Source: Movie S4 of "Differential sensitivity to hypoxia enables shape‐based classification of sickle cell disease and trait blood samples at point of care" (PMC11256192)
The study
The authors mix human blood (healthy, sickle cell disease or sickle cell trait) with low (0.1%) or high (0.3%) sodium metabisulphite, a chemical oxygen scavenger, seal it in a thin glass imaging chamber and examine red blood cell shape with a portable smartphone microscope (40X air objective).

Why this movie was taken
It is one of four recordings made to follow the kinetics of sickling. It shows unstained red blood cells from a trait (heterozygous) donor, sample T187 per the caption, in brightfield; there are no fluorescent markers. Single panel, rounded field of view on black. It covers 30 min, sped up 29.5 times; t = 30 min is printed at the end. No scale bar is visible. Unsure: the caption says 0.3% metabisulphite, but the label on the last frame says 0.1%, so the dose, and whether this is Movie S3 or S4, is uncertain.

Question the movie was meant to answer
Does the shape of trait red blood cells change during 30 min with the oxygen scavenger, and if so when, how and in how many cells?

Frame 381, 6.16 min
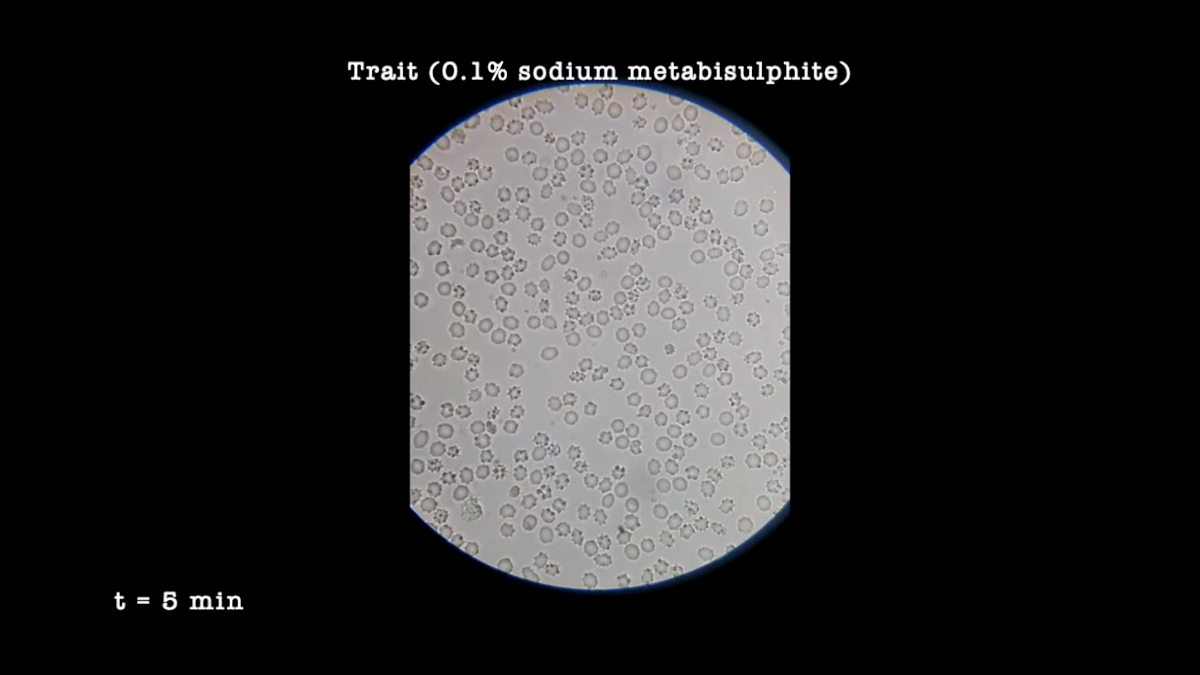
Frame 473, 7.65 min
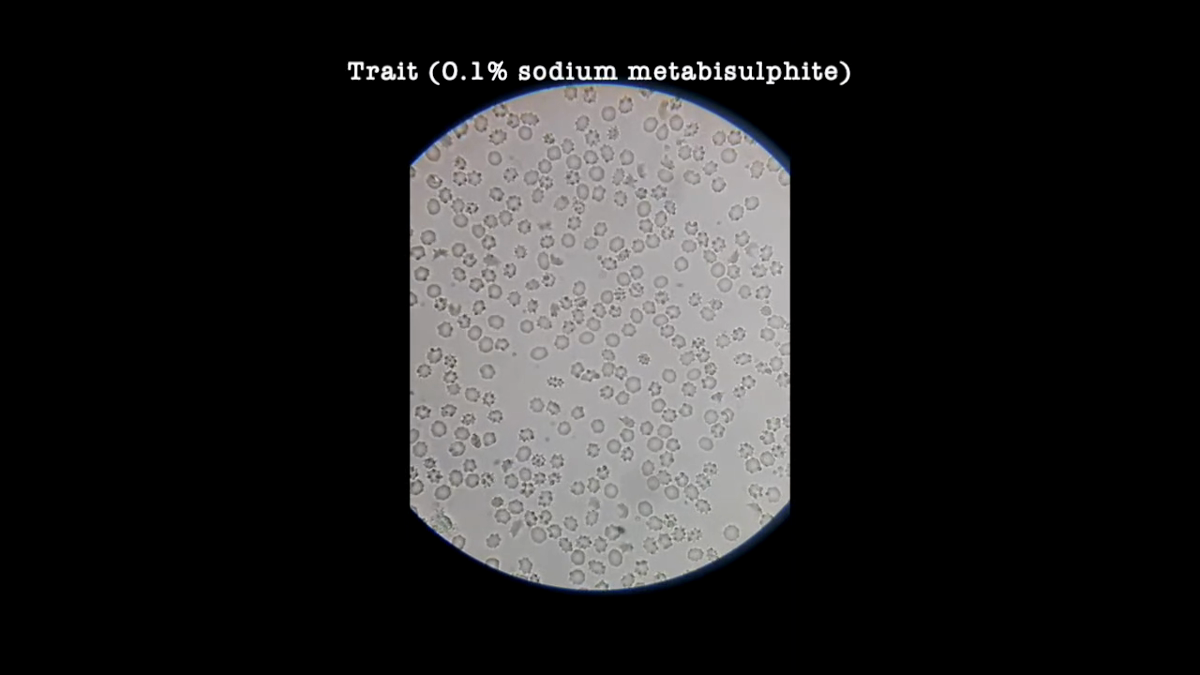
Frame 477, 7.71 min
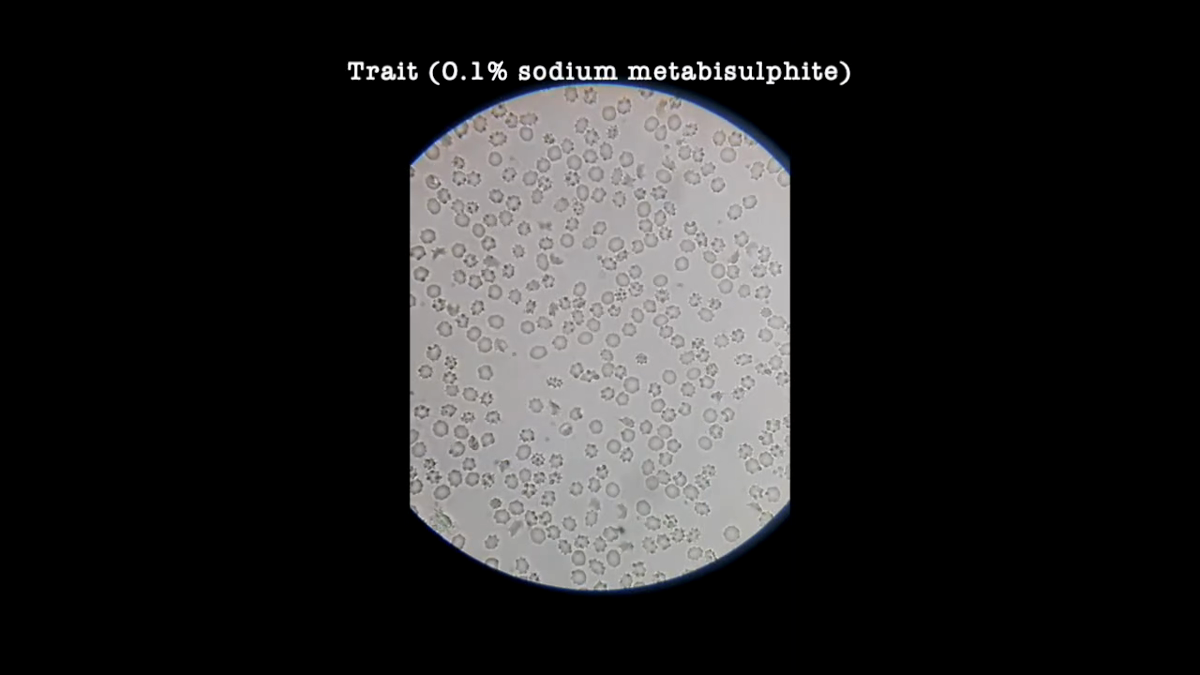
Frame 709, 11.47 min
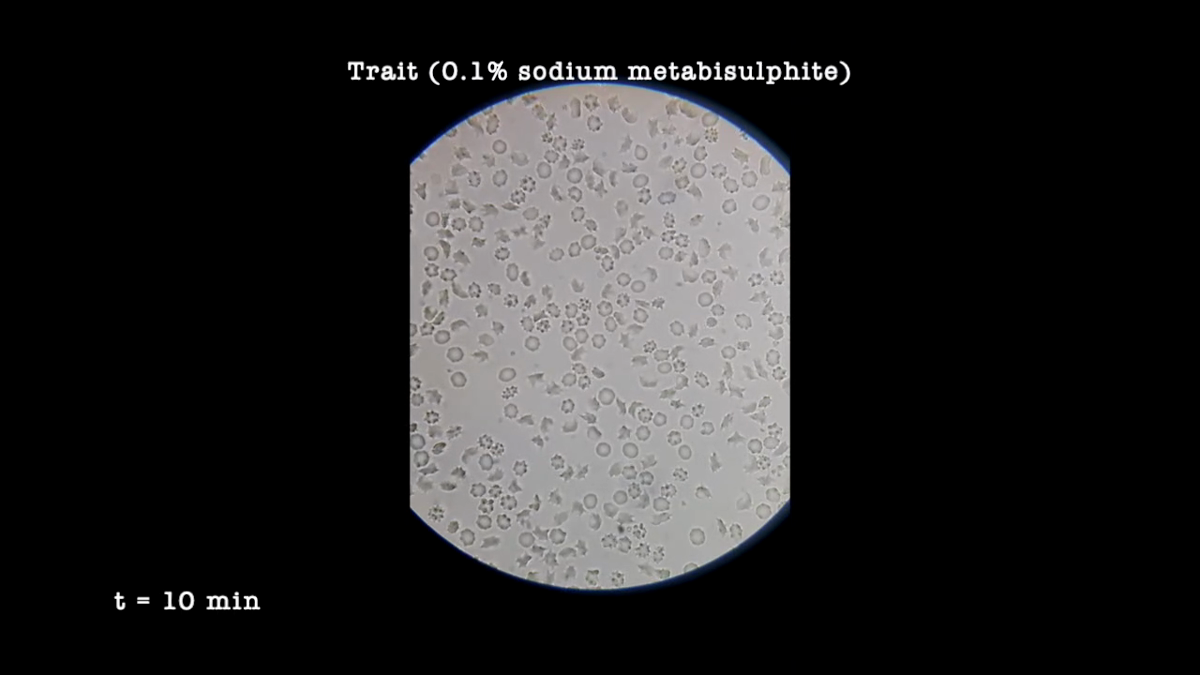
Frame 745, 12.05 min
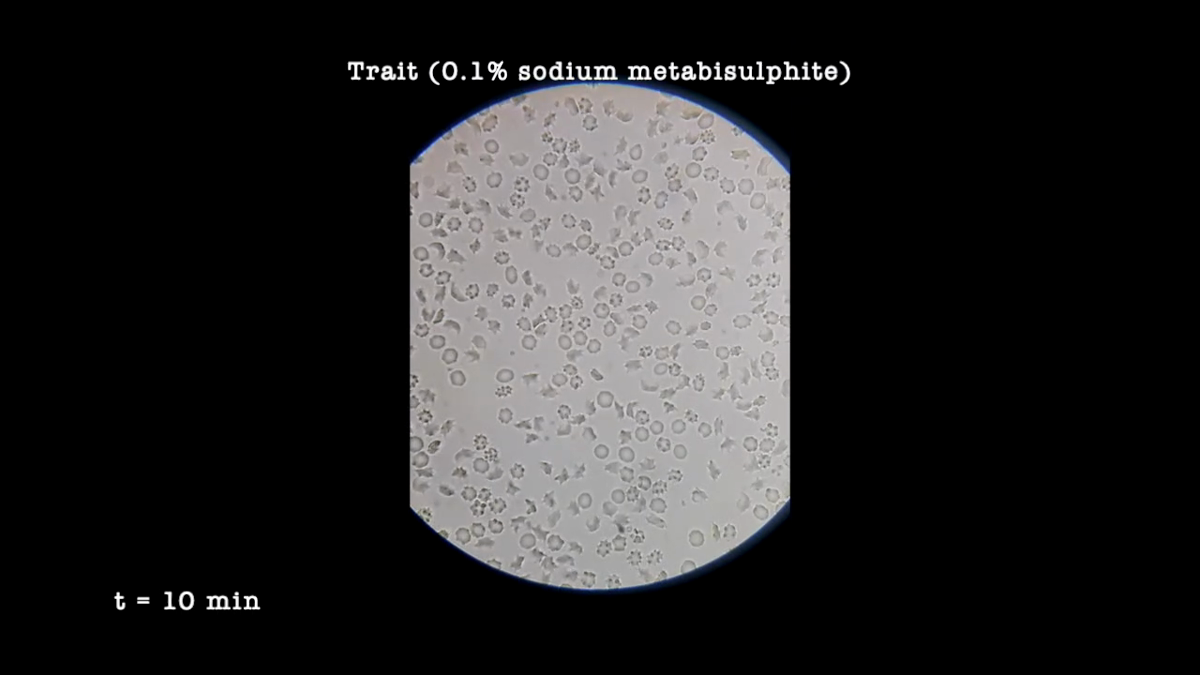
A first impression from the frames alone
Abrupt single-cell sickling in a fast burst and long tail, leaving about 40% of trait cells unsickled. Seen: the first cell converts at about 6 min, conversion is fastest at about 8-10 min, about half are sickled by 11-12 min, and the share ends at about 60-65%. Unsickled discs and studded echinocytes sit beside sickled cells. Two more cells convert at about 27.7 and 28.2 min after roughly four quiet minutes. Known: every trait red cell normally carries some haemoglobin S, and the nucleation delay depends very steeply on its concentration. Inference: the movie may map a spread in haemoglobin S fraction or total haemoglobin concentration onto a spread of onset times. A single random rate shared by all cells would not easily give both the fast burst and the near-plateau. Changing oxygen is a competing explanation.

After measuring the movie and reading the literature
Sickle-trait cells sickle unequally in one sample
In one recording of blood from a sickle-cell carrier losing oxygen, individual red cells snap into sickled shapes mostly between 7 and 13 minutes while about a third keep their shape for 30 minutes, so the cells must differ in how easily they sickle, as established haemoglobin S theory would lead one to expect.

First, the limits: this is one donor and one field, oxygen was not recorded in the chamber, and no cell's haemoglobin was measured. The pattern is seen; its cause is not tested.

Nothing sickles for six minutes. The sickled share then rises from 9% at 8 min to 34% at 10, 55% at 13, 65% at 20 and 68% at 30 min; hand counting gives 79 of 114 cells (69%) at the end. The reader's burst and tail are right, but about a third of cells survive, not 40%. The classifier misses sickled cells in the dim frames before 13 min, so the true burst is steeper. Cells switch within about one 8 s sample. Of 45 cells unsickled at 20 min and followed to the end, three switched. The supplement assigns this movie to 0.3%, and the 0.1% trait movie stays at 0-2%.

The chance per minute that an unsickled cell switches peaks near 0.13 at 9-11 min and falls to about 0.02 or less after 20 min, in tracked cells and in whole-field counts that need no tracking. The paper's bulk curve says oxygen is then still lower. A single shared rate that only rises as oxygen falls is rejected with 135 onsets, with 100 strict ones, and with 85 away from cuts. No verified unsickling and no field gradient argue against returning or uneven oxygen, without excluding a weak form. Cells in this sample therefore probably differ persistently.

Why is inferred. Haemoglobin concentration is the leading candidate because Henry et al. derive fraction-sickled curves from its distribution, with agreement for disease cells, and trait cells have long been used in single-cell assays. My own size test is weak: larger cells switched later among 88 early sicklers (p=0.011, uncorrected), but area did not predict whether a cell sickled. Crenation did not predict it either.

The paper reports first-cell delay and the 30 min endpoint, not the time course. Its Fig. 2d allows my 68% (four trait samples, about 66-89%), but Fig. 3e shows almost no unsickled cells in three trait samples at this dose. The surviving third must not be generalised to trait blood.

Verdict: a real pattern in one recording, expected from known haemoglobin S physics. A distinct resistant class is about 4% likely.

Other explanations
1. Falling oxygen with one population: explains the delay and rise; rejected as the whole explanation if oxygen falls steadily. About 5%.
2. Reoxygenation or scavenger exhaustion: would lower the hazard too. Against: no verified unsickling, chamber sealed with lacquer. Weak reoxygenation that stops new sickling without reversing old is not excluded, as oxygen was not recorded. About 8%.
3. Local oxygen differences: no onset gradient. Short-range differences untested. Below 5%.
4. Crenation, acid or osmotic state (0.3% mix pH 5.83): smooth and studded cells both survive; crude texture did not separate early sicklers from others (0.086 vs 0.082, p=0.10, n=147). Possible contributor, about 10%; per-cell volume change under acid untested.
5. Artefact: drift, swaps and brightness bias are real, but the whole-field hazard needs no tracking, the slowing persists at constant brightness after 15 min, and the bias hides early sickling. About 2%.
6. HbS-fraction or HbF mosaicism: untested.

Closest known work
Nearest, opened: PMC7334536 (Henry et al. 2020, passages). Same: concentration distributions divide cells into those that can and cannot hold fibres; sickling time follows from integrating 1/delay time as oxygen falls; measured and calculated fraction-sickled curves agree for SS cells deoxygenated over tens of minutes; trait concentration distribution measured, and trait sickling by the same assay cited. Differs: calculated for 37 °C, nitrogen not metabisulphite, SS test data; does not calculate this curve. 
PMC9669753 (Eaton review 2022, passages opened): single-cell delay times in trait cells by laser photolysis, effect of cell volume, nitrogen assay on trait cells. Differs: drug screening. The primary papers were not found. 
PMC11008125 (one passage opened): automated sickled/unsickled classification by shape; no trait text returned. 
PMC4992839 (only listed in search, not opened): phase imaging of single trait cells. 
Left as new: only the measured onset distribution for one metabisulphite-treated trait sample; I know of no new principle.

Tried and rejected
Unsickling: 21 automatic reversals checked, none real. Spatial wave: none. Crenation texture: no separation. Area as predictor of sickling: none. Automatic late onsets: eight after 22 min, of which four are supported by the montage; the others begin with no visible unsickled cell. Classifier on disease movies: rejected (0.14 to 0.39 at a brightness step in S1, and disagreement with the picture). First segmentation failed on the last frame and was repaired. The paper was read before the kinetics were finished, so the analysis was not blind.

